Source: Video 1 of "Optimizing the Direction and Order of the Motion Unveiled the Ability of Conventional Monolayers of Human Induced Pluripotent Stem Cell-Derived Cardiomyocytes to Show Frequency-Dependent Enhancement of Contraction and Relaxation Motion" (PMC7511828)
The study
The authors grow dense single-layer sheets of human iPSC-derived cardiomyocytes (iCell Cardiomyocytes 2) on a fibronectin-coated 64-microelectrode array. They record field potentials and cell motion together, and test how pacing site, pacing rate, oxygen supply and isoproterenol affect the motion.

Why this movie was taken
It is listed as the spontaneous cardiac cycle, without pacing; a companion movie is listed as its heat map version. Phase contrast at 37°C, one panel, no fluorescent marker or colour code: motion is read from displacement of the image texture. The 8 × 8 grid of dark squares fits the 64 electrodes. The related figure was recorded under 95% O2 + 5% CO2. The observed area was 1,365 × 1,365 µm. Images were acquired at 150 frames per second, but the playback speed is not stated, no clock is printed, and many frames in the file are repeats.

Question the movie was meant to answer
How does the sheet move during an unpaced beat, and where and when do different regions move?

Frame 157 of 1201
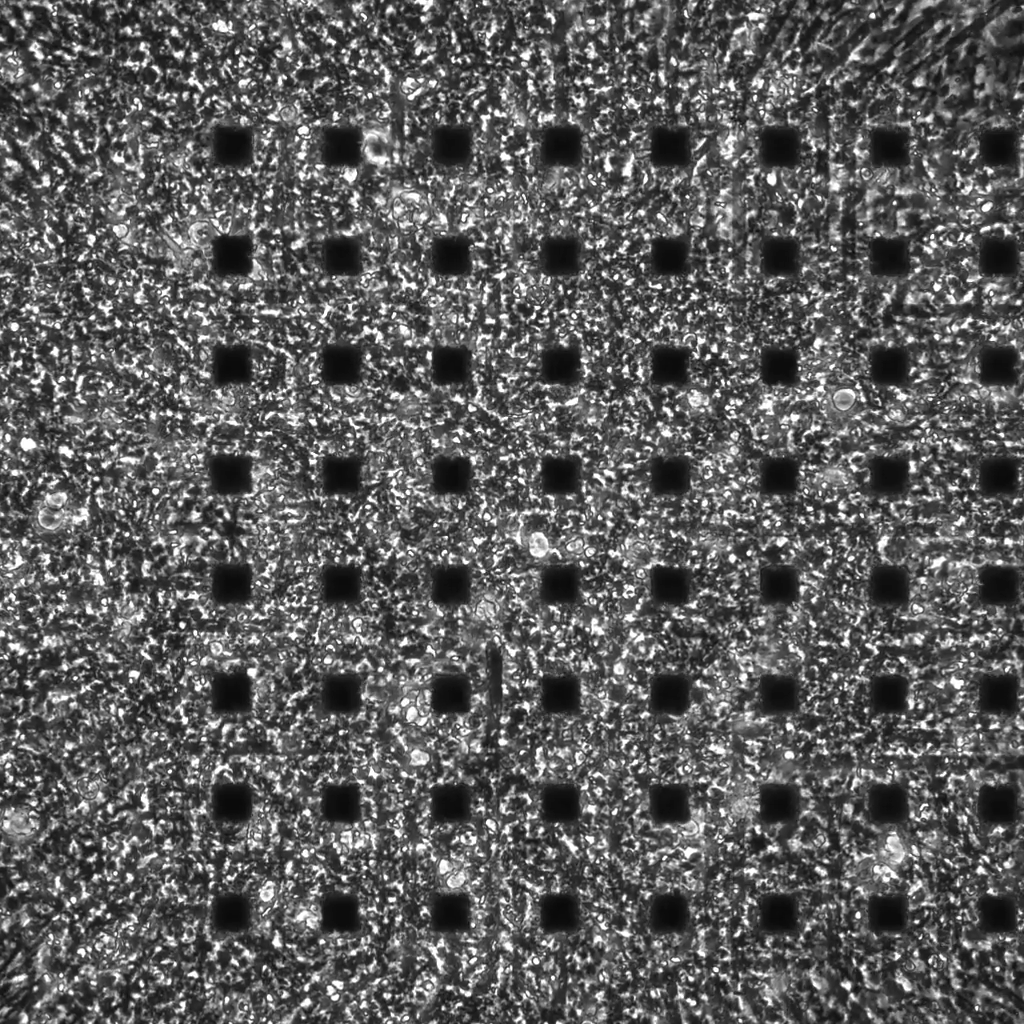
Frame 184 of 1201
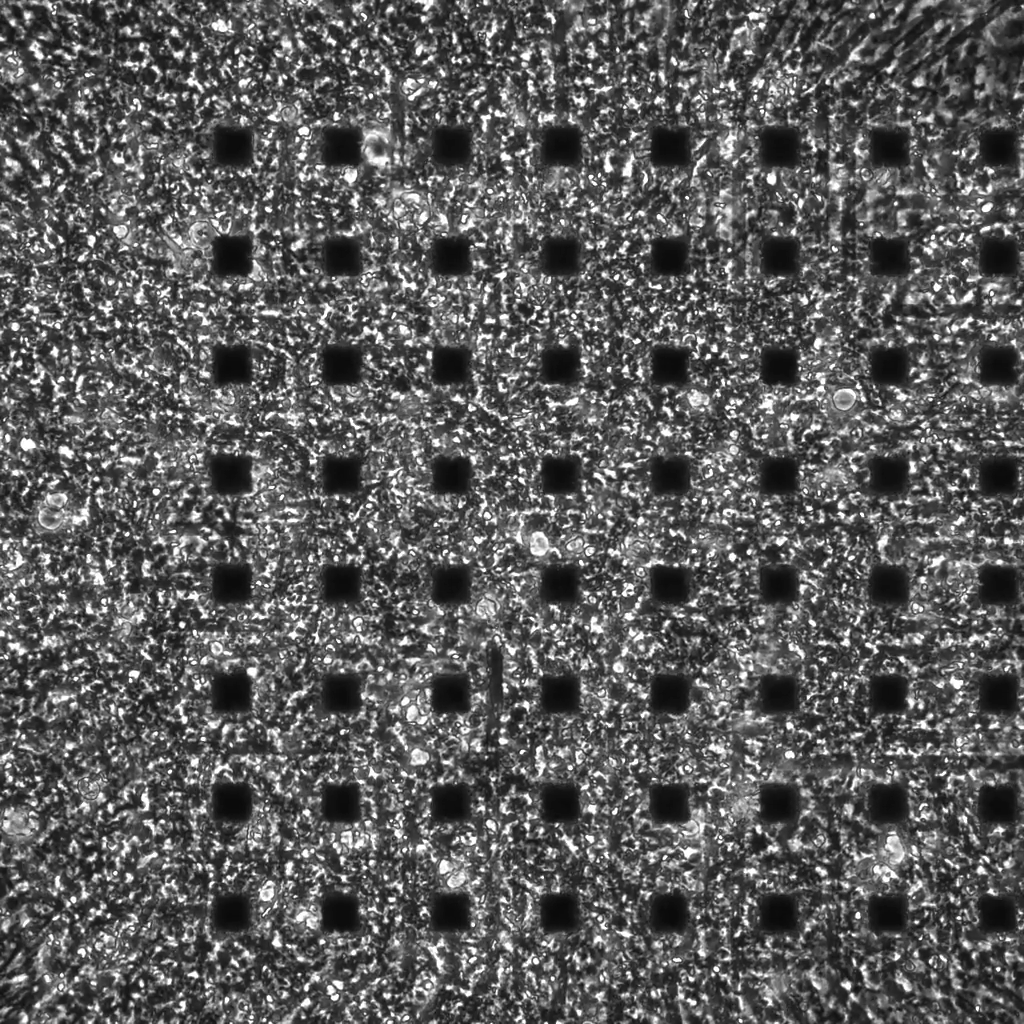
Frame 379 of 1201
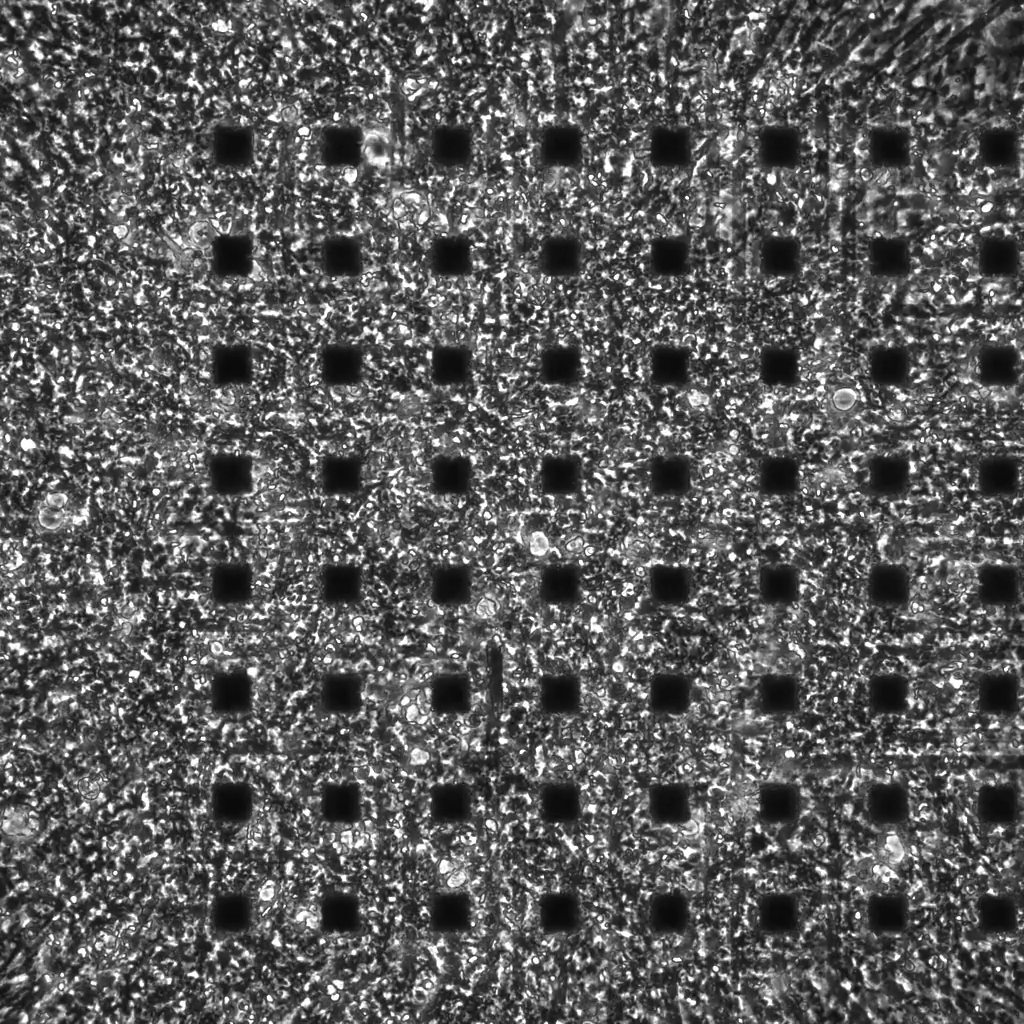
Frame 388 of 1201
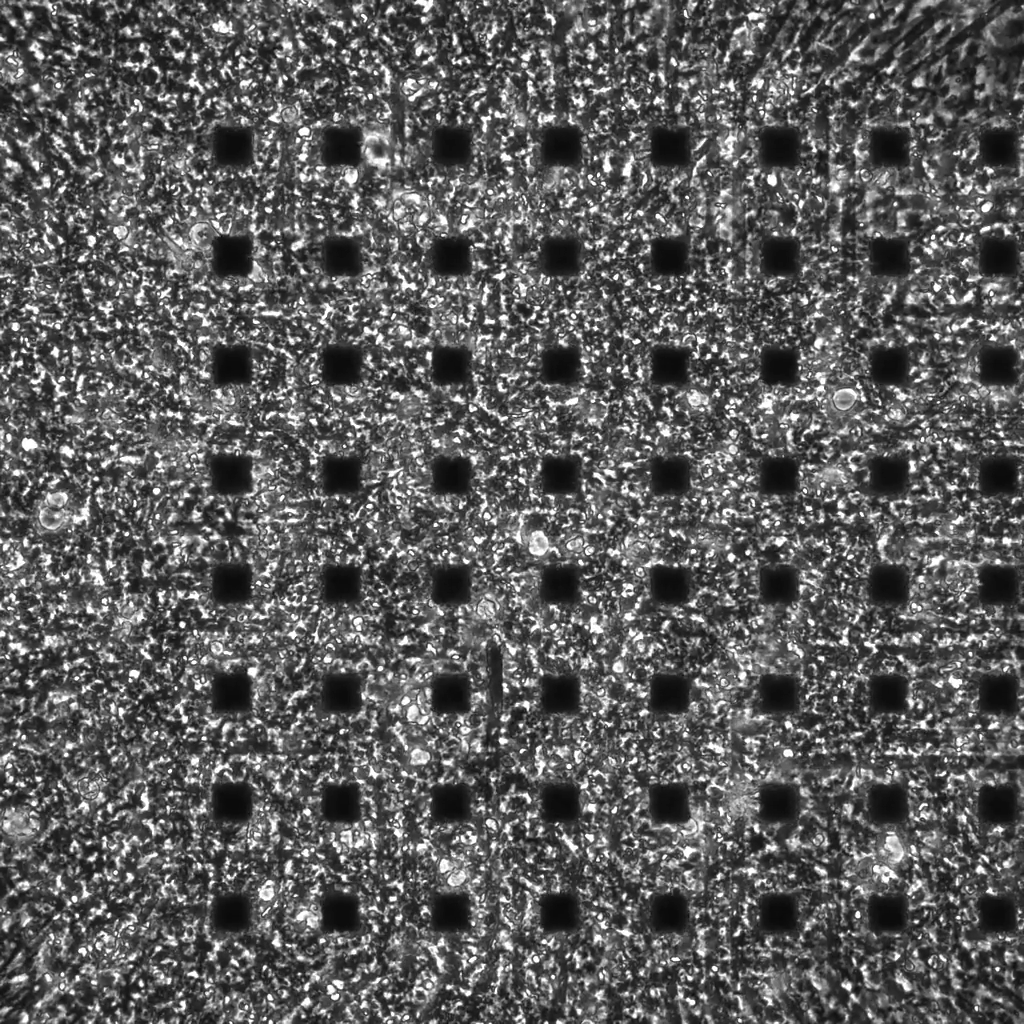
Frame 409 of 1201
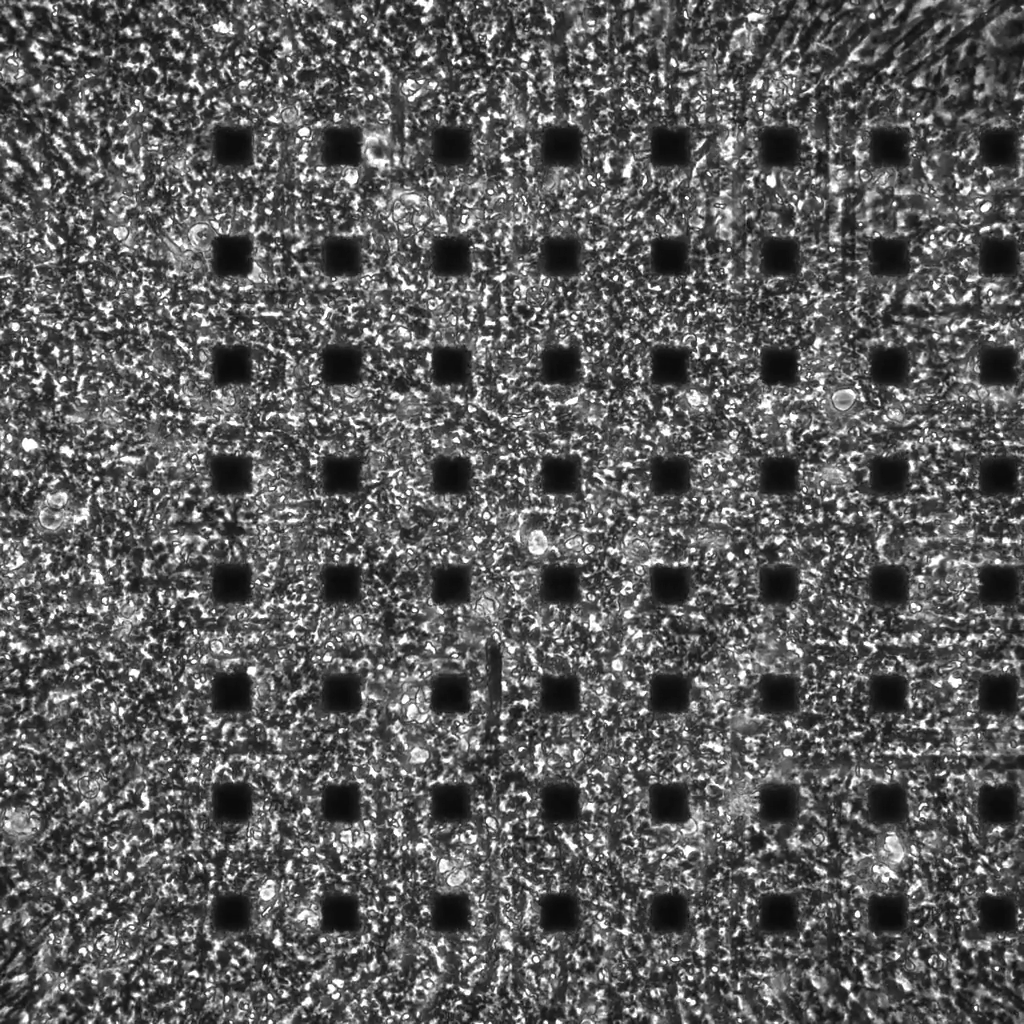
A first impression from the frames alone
Each relaxation carries the tissue past rest by almost as much as the contraction moved it. Frames: in all four complete beats the cells converge on the middle electrode rows (typical 1.4 µm), then reverse through rest and spread by about 1.2 µm, over 3 µm in the lower right, before settling. The area goes from about 0.3% smaller to about 0.2% larger. Established: a thin cell layer on a rigid support in fluid should be heavily damped, so a passive rebound this large is unexpected. Inference: the outward stroke may be driven. Cells that release early could be stretched by neighbours still bearing force, or tissue outside the field could reach peak tension later and pull the field outward. The sheet would then hold two mechanical domains working in sequence, and the second stroke would be another region's contraction rather than recoil. Elastic rebound remains possible.

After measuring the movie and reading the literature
Early-relaxing heart cells stretch while neighbours still shorten
In one sheet of human heart cells, all ten beats measured show the middle shortening and then spreading past its resting size while fixed patches at the lower right and corners are still shortened, so the last part of the "relaxation" is tissue returning from overstretch.

Untested first: there is no force, calcium or local voltage map, and every movie comes from one sheet. What follows is motion and strain; the cause is inferred.

The tissue does not simply contract and return. In 4 of 4 unpaced beats it moves about 1.45 µm, reverses through rest, and reaches 1.1-1.2 µm on the other side about 500 ms after onset. Displacements at the two peaks oppose at 70-73% of sites; 8-9% agree. A second tracker, near-still electrodes and synthetic dilations support it. The observation stands for most of the field.

Local strain shows more. While the centre is stretched about 0.75% past rest, a fifth of the patches, mainly lower right and corners, are shortened. Patches chosen on beat 1 predict beats 2-4. The lower-right patch shortens early, is pulled back as the centre contracts, then shortens again as the centre lengthens: a tug-of-war inside the frame. This favours the reader's 'two domains in sequence', without needing all the pull to come from outside, though the net area gain means outside tissue takes part.

The overshoot recurs in 6 of 6 paced beats, fully with Edge pacing (ratio 0.84-0.87) and weakly with central pacing (0.51-0.55, only 53-55% opposed). That weakening runs against the simplest version, in which the first region to contract is stretched most. Maps are similar but not identical (r 0.64-0.89). Since excitation crosses the field in about 7 ms, I infer that local twitch duration or strength sets the order and pacing modulates it. Inertial rebound is implausible in an overdamped film. An active drop in central tone that passively compresses the patches is not excluded.

The paper reports two relaxation speeds. At the second peak, 82-98% of moving sites head toward rest and 87-98% move opposite to the first peak, in 10 of 10 beats. In this sheet, then, the 'slow relaxation' is the return stroke. Figures 1 and 7 already draw the opposite sign, and the Discussion suggests a passively stretched centre, so this is partly in the paper. Its text attributes the phase to sodium-calcium exchange; none of its nine figures shows passage beyond rest or strain. Exchange may still time the release.

Rebound stretch of early walls by late ones is known in the ventricle (PMC10716988). This is a new case of that kind, useful mainly as a caution about unsigned speed traces. Calcium imaging with strain mapping in several sheets would decide it.

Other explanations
1. Elastic (inertial) rebound, about 2%: a thin wet layer on a rigid base cannot ring over hundreds of ms (established mechanics, order-of-magnitude inference; not tested by changing viscosity).
2. Passive viscoelastic memory, about 6%: a linear material under load of one sign recovers toward rest, not through it (inference); it needs local loads that change sign, which is the domain model.
3. Transient fall of resting tone, strongest in the centre, about 12%: the centre would spread actively and compress the patches passively. It fits the simultaneous shortening; the early, independent shortening of the lower-right patch makes it less likely. Not excluded.
4. Drift, focus or texture artefact, about 3%: electrodes still, two trackers agree, strain calibrated. Out-of-plane tilt is not fully excluded.
5. Tissue outside the field does all the pulling (first reader's version), about 2% alone: in-field patches shorten late; a contribution is likely.
6. SERCA then NCX as two speeds of the same unloading motion (the paper's reading): not enough alone, because the second phase runs opposite to the first. Either process may still set WHEN a domain releases.

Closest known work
PMC7511828 (source, opened): same sheet, signed reversal plotted, passive stretch of the centre suggested. Left as new: passage beyond rest by 74-87% of contraction (spontaneous, Edge) or about half (MRR), the in-field patches shortened at the same moment, and the vector test that the slow phase is the return stroke.
PMC10716988 (opened in passages), nearest outside it: early-activated ventricular wall shortens, then undergoes rebound stretch by a delayed wall; clinical strain and two-compartment model. Same principle; there it is driven by activation delay in a ventricle, here in a flat cultured sheet activated within about 7 ms.
Not opened, search listings only: PMC9409501 (post-systolic shortening index) and PMC3984432 (image correlation of single iPSC cardiomyocytes). Hayakawa 2014 and Sugiyama 2019, cited by the source for the method, did not come up and were not read, so prior notice there is possible.

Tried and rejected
First tracking run gave no output; repeated in parts. A first overshoot detector missed Edge pacing by stopping at a late minimum; mean-divergence detection corrected it. First cross-correlation script crashed, rewritten. Electrode shifts cannot account for the effect. Prediction that central pacing enlarges the overshoot: came out against. Speed peaks in a check are noisy in paced movies (several sub-peaks); the last was taken as the slow phase by rule, and in one Edge beat (235) it is barely above its dip in time (449 against 483 ms). Four literature searches aimed at sheets or strain showed no iPSC-monolayer paper reporting the overshoot; the search reaches titles and abstracts only.

